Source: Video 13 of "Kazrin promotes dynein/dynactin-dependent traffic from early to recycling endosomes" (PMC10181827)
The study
The authors made mouse embryonic fibroblasts lacking kazrin (kazKO, by CRISPR-Cas9), put back GFP, GFP-kazrin C or a truncated GFP-kazrin C with a doxycycline-inducible lentiviral system, and examined how internalised material travels through the cell.

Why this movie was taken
It belongs to a set comparing endosome motility between these cell lines. Here kazKO cells express low levels of GFP alone, the control for kazrin re-expression. White spots on black are Texas Red-transferrin, a fluorescent endocytic cargo loaded at 16 °C so that it collects in early endosomes; GFP is not described as displayed. Cells were imaged live immediately after shifting to 37 °C with unlabelled transferrin. Four magnified fields are shown side by side, each about 12.8 × 12.5 µm. Each frame is a maximum-intensity projection of a spinning-disk confocal Z-stack, taken every 3 s for 1.5 min. No clock, scale bar or marker of the cell centre is visible.

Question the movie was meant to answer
How do transferrin-loaded endosomes move in kazrin-knockout cells expressing only GFP: how far, how fast and along what kind of paths?

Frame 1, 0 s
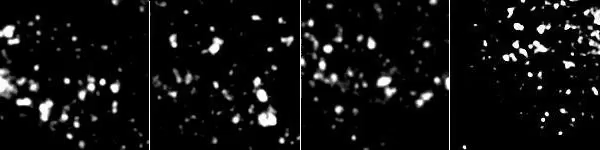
These fibroblasts have taken up iron-carrying transferrin on its receptor, and the labelled cargo now marks their early endosomes. In mammalian cells generally, clathrin-coated vesicles deliver transferrin to these compartments, which fuse, sort cargo and send the receptor back to the surface, either directly or through recycling endosomes often gathered near the centrosome. Dynein carries endosomes along microtubules toward that centre and kinesins carry them outward, while tethering and actin can hold them in place. Loading at 16 °C lets cargo enter but slows its onward passage; warming to 37 °C releases the block, and unlabelled transferrin prevents a fresh labelled wave. Because these cells lack kazrin and GFP alone should not replace it, their movements show what transport remains without it.

At the start, transferrin is still spread among many separate endosomes, from faint puncta near the resolution limit to bright bodies about a micrometre across, as expected after the cold load. Some are two-lobed or elongated, and two fields contain a larger mass; these could be docked or fusing endosomes, tubulating ones, or neighbours overlapping in the projection. The fourth cell's endosomes crowd toward one side. The companion whole-cell movie includes this same area and places that side next to the cell's densest transferrin cluster, so it probably faces the juxtanuclear recycling region, although neither movie marks the nucleus or centrosome. Motion cannot yet be judged.

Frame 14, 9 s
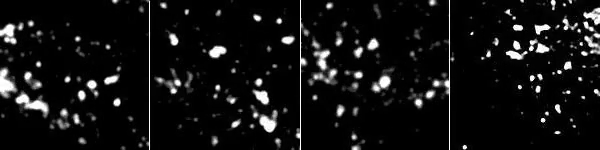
Most endosomes in these kazKO cells are remodelling near where they started rather than travelling: many bright bodies shift by only a few hundred nanometres in 9 s, and no long directed run can be followed. They are probably held by tethers, actin or opposing motors, although a small carrier moving at about 1 µm/s could cross several micrometres between frames and go untracked.

Membranes are nevertheless active. In the first cell, a small round endosome and a larger neighbour about 1.2 µm away join by 3 s and remain one oblong body at 9 s, a candidate for fusion, though tight docking would look similar. A stacked pair nearby becomes one body by 3 s and is round by 7 s, which also favours docking or fusion for some of the earlier two-lobed shapes.

A large endosome about 2 µm long behaves less decisively: it bends and touches its neighbour by 3 s, keeps only a faint bridge near 7 s and is joined again by 9 s, probably pulled by a motor or a microtubule contact. Beside another endosome, a faint curved strand appears as separate puncta at 7 s: perhaps a sorting tubule breaking up, or small vesicles briefly aligned.

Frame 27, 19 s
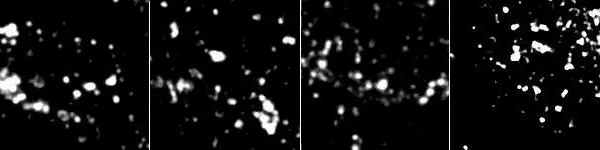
The kazKO endosomes are still mostly staying local, but they exchange contacts quickly, joining some neighbours and leaving others. In the second cell, a large endosome stretches and creeps roughly 0.7 µm toward the mass beside it, while that mass separates into lobes; by 19 s they form one touching chain. In the first cell, a small bright endosome leaves its dimmer neighbour and reaches the large mass. The third cell shows the reverse: by 12 s two joined bodies part, and the upper one lines up with another endosome. The oblong body that formed in the first cell at 3 s is still single and is becoming more compact, so that union is outlasting the others.

Such short, pulsed steps probably reflect brief motor pulls against tethers or actin. Contact here does not prove fusion, and the parting shows that some joined shapes are reversible docking or overlap.

One bright endosome in the third cell dims sharply between 12 and 15 s but does not leave: a faint body remains in the same place at 19 s. Its neighbours persist, so bleaching is unlikely; it may have moved toward the edge of the imaged depth or lost cargo quickly. No long run can be traced.

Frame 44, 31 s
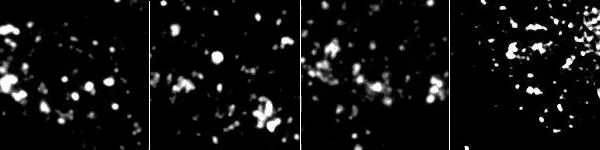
The kazKO endosomes are still reshaping locally, and one in the first cell changes from vesicle-like to tubular. At 19 s its transferrin outlines a dim ring about 1 µm wide, probably receptor-bound cargo in the limiting membrane around a dark lumen, although a curled tubule would look similar. It flattens by 23 s, grows thin tails by 25 s and is a branched strand by 31 s. Motors pulling on the membrane probably draw it out. In other cells such tubules sort receptors for recycling, but no carrier clearly detaches here.

A small bright endosome beside it jumps about 1.2 µm between 25 and 29 s, if it is the same body, then nearly stops: a brief run between pauses. Nearby, a bright pair pulls away from a dimmer segment and compacts.

In the second cell the clustered mass opens into arms and a loop while staying in place, so it is a network of contacts or tubules rather than one fused endosome. Long directed transport remains unseen.

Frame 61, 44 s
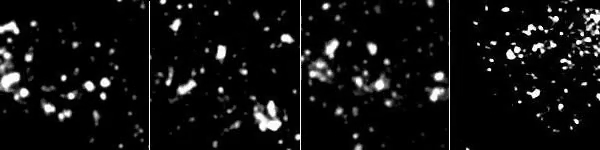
The kazKO endosomes now show a short traceable run as well as steps that reverse. In the third cell, a small isolated endosome covers about 2 µm one way in three successive intervals from 28 to 37 s, averaging about 0.25 µm/s, then stops where a dimmer body lies. In other cells, early endosomes likewise alternate directed runs with longer pauses, and runs can end where endosomes meet (PMC4071412).

In the first cell, a small endosome travels about 1.6 µm by 38 s, touches a larger one, then moves back about 0.4 µm and remains distinct, so it probably docked without fusing. A dim endosome there stretches into a tubule about 1 µm long and shifts roughly 1 µm toward a bright neighbour, then slides partly back; opposing motors or a tether under tension could explain this. The branched strand has resolved into adjacent compact bodies, but no carrier visibly leaves.

In the fourth cell, two bodies that touch at 31 s become one by 34 s and remain single at 44 s, which suggests fusion. A third-cell cluster instead splits in two. The endosome there that had dimmed in place is fully bright again by 44 s, which fits movement through the imaged depth better than loss of its cargo, though refilling by fusion is possible.

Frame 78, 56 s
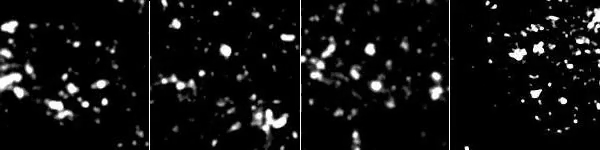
The kazKO endosomes now show a clear touch-and-part encounter. In the first cell, a large round endosome stays near a bright neighbour, with faint membrane between them, until 52 s. It then moves about 1 µm in one frame interval and touches a smaller endosome at 54 s. By 56 s the two are apart, the small one displaced by roughly 0.8 µm, so they probably docked briefly without fusing. The sudden start suggests a motor winning after a restraint gave way.

The same cell extends thin transferrin-bearing tubules. At 54 s two reach more than 1 µm from one endosome, one toward a neighbour's tail; by 56 s they are gone, leaving a faint isolated strand and a punctum. Scission would fit, though retraction or focus change remains possible.

The two-lobed body reported as nearly separating rejoined by 48 s, then met the larger endosome. In the second cell, an elongated body links with a tubule-like neighbour that had lain beside it, so that the two form one chain of rounded bodies by 56 s. Motion remains mostly local.

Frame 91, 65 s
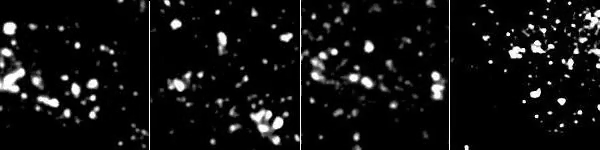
The kazKO endosomes go on exchanging partners locally, with parting and stretching dominating this interval. In the second cell, the large cluster sends out a dim tail about 1.5 µm long at 56 s, and by 65 s a bright round body sits on a short neck in its place. This could be a carrier being drawn from the cluster, or an endosome arriving from outside the field and docking.

In the first cell, the large endosome and the curved body touching it separate by 59 s: the curved membrane resolves into rounder bodies, while the larger endosome elongates to about 2 µm, still in place. This suggests released docking or scission, with motors pulling on membrane whose bulk remains anchored. A dim endosome there extends a tail about 1 µm long at 59 s, which becomes separate patches by 62 s and is mostly gone by 65 s; again scission or retraction would fit, and no carrier from it can be followed.

Also in the second cell, a previously round endosome stretches to nearly 2 µm, whereas the loose chain gathers into a compact body. Third-cell movement reverses: one endosome drifts almost 1 µm from its bright neighbour, then returns beside it. No further sustained run can be traced.

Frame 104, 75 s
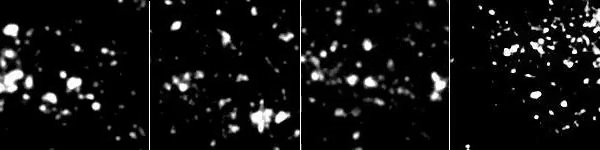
The kazKO endosomes add another candidate for fusion. In the first cell, two bright endosomes about 1.5 µm apart at 65 s become one body by 68 s, larger than either, as one moves roughly 1 µm in a single interval. The body rounds by 72 s and grows two short projections by 75 s. That outlasts the touch-and-part contact and suggests homotypic fusion after a brief motor pull, although tight docking would look similar.

A body also leaves a cluster. In the second cell, the bright body on a short neck at 65 s is separated by a gap at 68 s and moves about 0.8 µm farther away by 72 s, to the edge of the field. This is the nearest thing so far to scission with a departing carrier, although an endosome that had docked and left would look the same. The cluster itself opens into lobes and tightens again by 75 s.

Other contacts fail. In the first cell, a thin transferrin-bearing bridge links two endosomes at 68 s, spanning just over 3 µm together; by 72 s it is gone and the larger endosome has compacted. In the third cell, a small endosome that had stayed put jumps about 1.3 µm between 72 and 75 s, if it is the same body, and stretches along its path.

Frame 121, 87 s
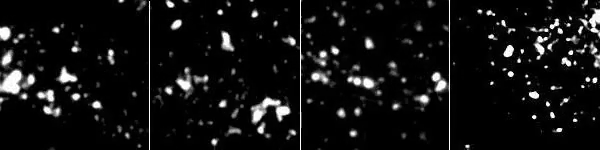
The kazKO endosomes now pull a dense cluster open without dispersing it. In the second cell, the cross-shaped mass compacts by 81 s, then stretches by 85 s into a chain that reaches the neighbouring endosome; by 87 s the two form an arch about 3.4 µm across, and a lower lobe has separated. Opposing motor pulls on linked membranes would explain this, and the rapid reopening supports a network of contacts over one fused body, although projection overlap remains possible.

In the third cell, the small endosome that jumped away by 75 s comes back about 1.3 µm by 85 s, to almost exactly the place it had left, and then stays. It drags a tail behind it at 78–81 s, whereas at 85 s a thin strand reaches ahead toward another small body. An elastic tether or a change in the winning motor would explain this excursion; in HeLa cells, endosomes under opposing motors also pause, elongate and reverse (PMC4071412). By 87 s, one member of a three-body group there has moved about 0.9 µm from its partners.

In the first cell, a small endosome joins a larger one by 85 s and the combined body becomes three-pronged, suggesting docking or fusion under tension. Fast carriers could still escape 3 s sampling.

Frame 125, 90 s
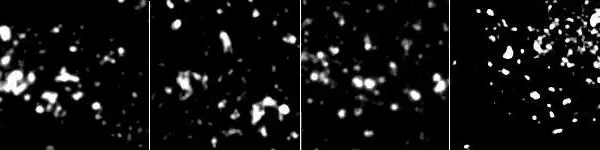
The kazKO endosomes finish with short pulls and changing contacts, and the third cell shows several. The large endosome that left its three-body group by 87 s keeps going the same way for about another 0.8 µm, toward the side where a dim protrusion had already extended, as if motors drew membrane out first and the bulk followed. Its two successive steps add up to about 1.6 µm in 6 s, a short directed run away from former partners. A smaller endosome appears about 1.3 µm to one side, stretched into two lobes along that direction, if it is the same body; roughly 0.4 µm/s would suit microtubule transport. Two members of a bright row close into one oblong body, by docking or fusion. Another endosome dims into a ring about 0.7 µm wide, perhaps membrane-bound transferrin around a dark lumen, though a focus change would look similar.

In the second cell, the arch's end lobe rounds up and begins to separate, again favouring linked endosomes over one fused body.

Without kazrin, these endosomes still move, tubulate, merge and part, but the clear runs reached only about 2 µm. Whether kazrin changes this needs quantified comparison with the rescue cells, and 3 s sampling could miss fast carriers.

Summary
The fibroblasts hold receptor-bound transferrin in early endosomes, which tether, fuse, sort cargo into tubules and move on microtubule motors; warming to 37 °C lets this resume. At 0 s the cargo sits in many separate endosomes, and over 90 s most stay near where they began. They are not inert. Some unions last: two endosomes in the first field join at 3 s, two in the fourth at 31–34 s and two more in the first at 68 s, probably by fusion. Other contacts break within seconds (54–56 s). By 31 s a ring-like endosome in the first field has become a branched strand, and at 54 s thin tubules appear that are gone by 56 s. A cluster in the second field repeatedly opens and tightens, forming a chain at 19 s, a cross at 75–78 s and an arch by 87–90 s; a body beside it separates at 68 s and moves off. Motors probably pull against tethers, actin or each other. In the fourth field, endosomes remain denser on the side facing the cell's main transferrin cluster, as located in the companion whole-cell movie, without collapsing toward it.

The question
Largely answered for this line. In kazKO cells expressing GFP, followed endosomes shift by a median of about 0.2–0.35 µm in 9 s, and only about 5–12% of 9 s shifts exceed 1 µm. Occasional steps cover about 0.8–1.5 µm, and the quickest average about 0.4 µm/s over one frame interval. Paths are short, pulsed and often reversed: out and partly back at 31–44 s, and a 1.3 µm excursion at 72–75 s that returns to its start by 85 s. Clear runs are few and short: about 2 µm at 28–37 s and 1.6 µm at 84–90 s. Linking is uncertain in crowded areas, projections hide depth, and 3 s sampling could lose fast carriers. Direction relative to the cell centre is unknown for three fields. Short movement alone is not a defect, since most early endosome movements in HeLa cells are short and long passages, at 1–2 µm/s, are the minority (PMC3167862). In the matching GFP-kazrin C movie, typical displacements are similar but several longer directed runs appear, one of nearly 4 µm; four fields per line cannot establish that kazrin causes this.

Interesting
1. Endosomes behave as if tethered. The second field's mass changes shape yet stays in place (19, 56, 75, 90 s), and a third-field endosome springs away and returns to the same spot (72–85 s). Moderately sure; overlap in projection and identity across the jump are the doubts. Correlative electron microscopy, or photobleaching one lobe to see whether transferrin refills it, would test membrane continuity.

2. Contacts have two outcomes: parting within seconds (54–56 s) or lasting union. The fourth-field pair that merges at 31–34 s is still one body at 90 s. Tethering may often fail before fusion. Fairly sure of the two outcomes, less sure that the second is fusion. Endosomes preloaded with two different dyes, with a content-mixing assay, would distinguish fusion from docking; lowering EEA1 would test tethering.

3. Most tubules vanish without a traceable carrier (54–56, 59–65, 68–72 s), but in the second field a tail at 56 s is followed by a body on a neck at 65 s that detaches at 68 s and moves away. It may be a carrier formed by scission or a visitor that docked and left. Low confidence in scission. Faster volumetric imaging with a sorting nexin marker, plus measurement of transferrin release, would separate these.

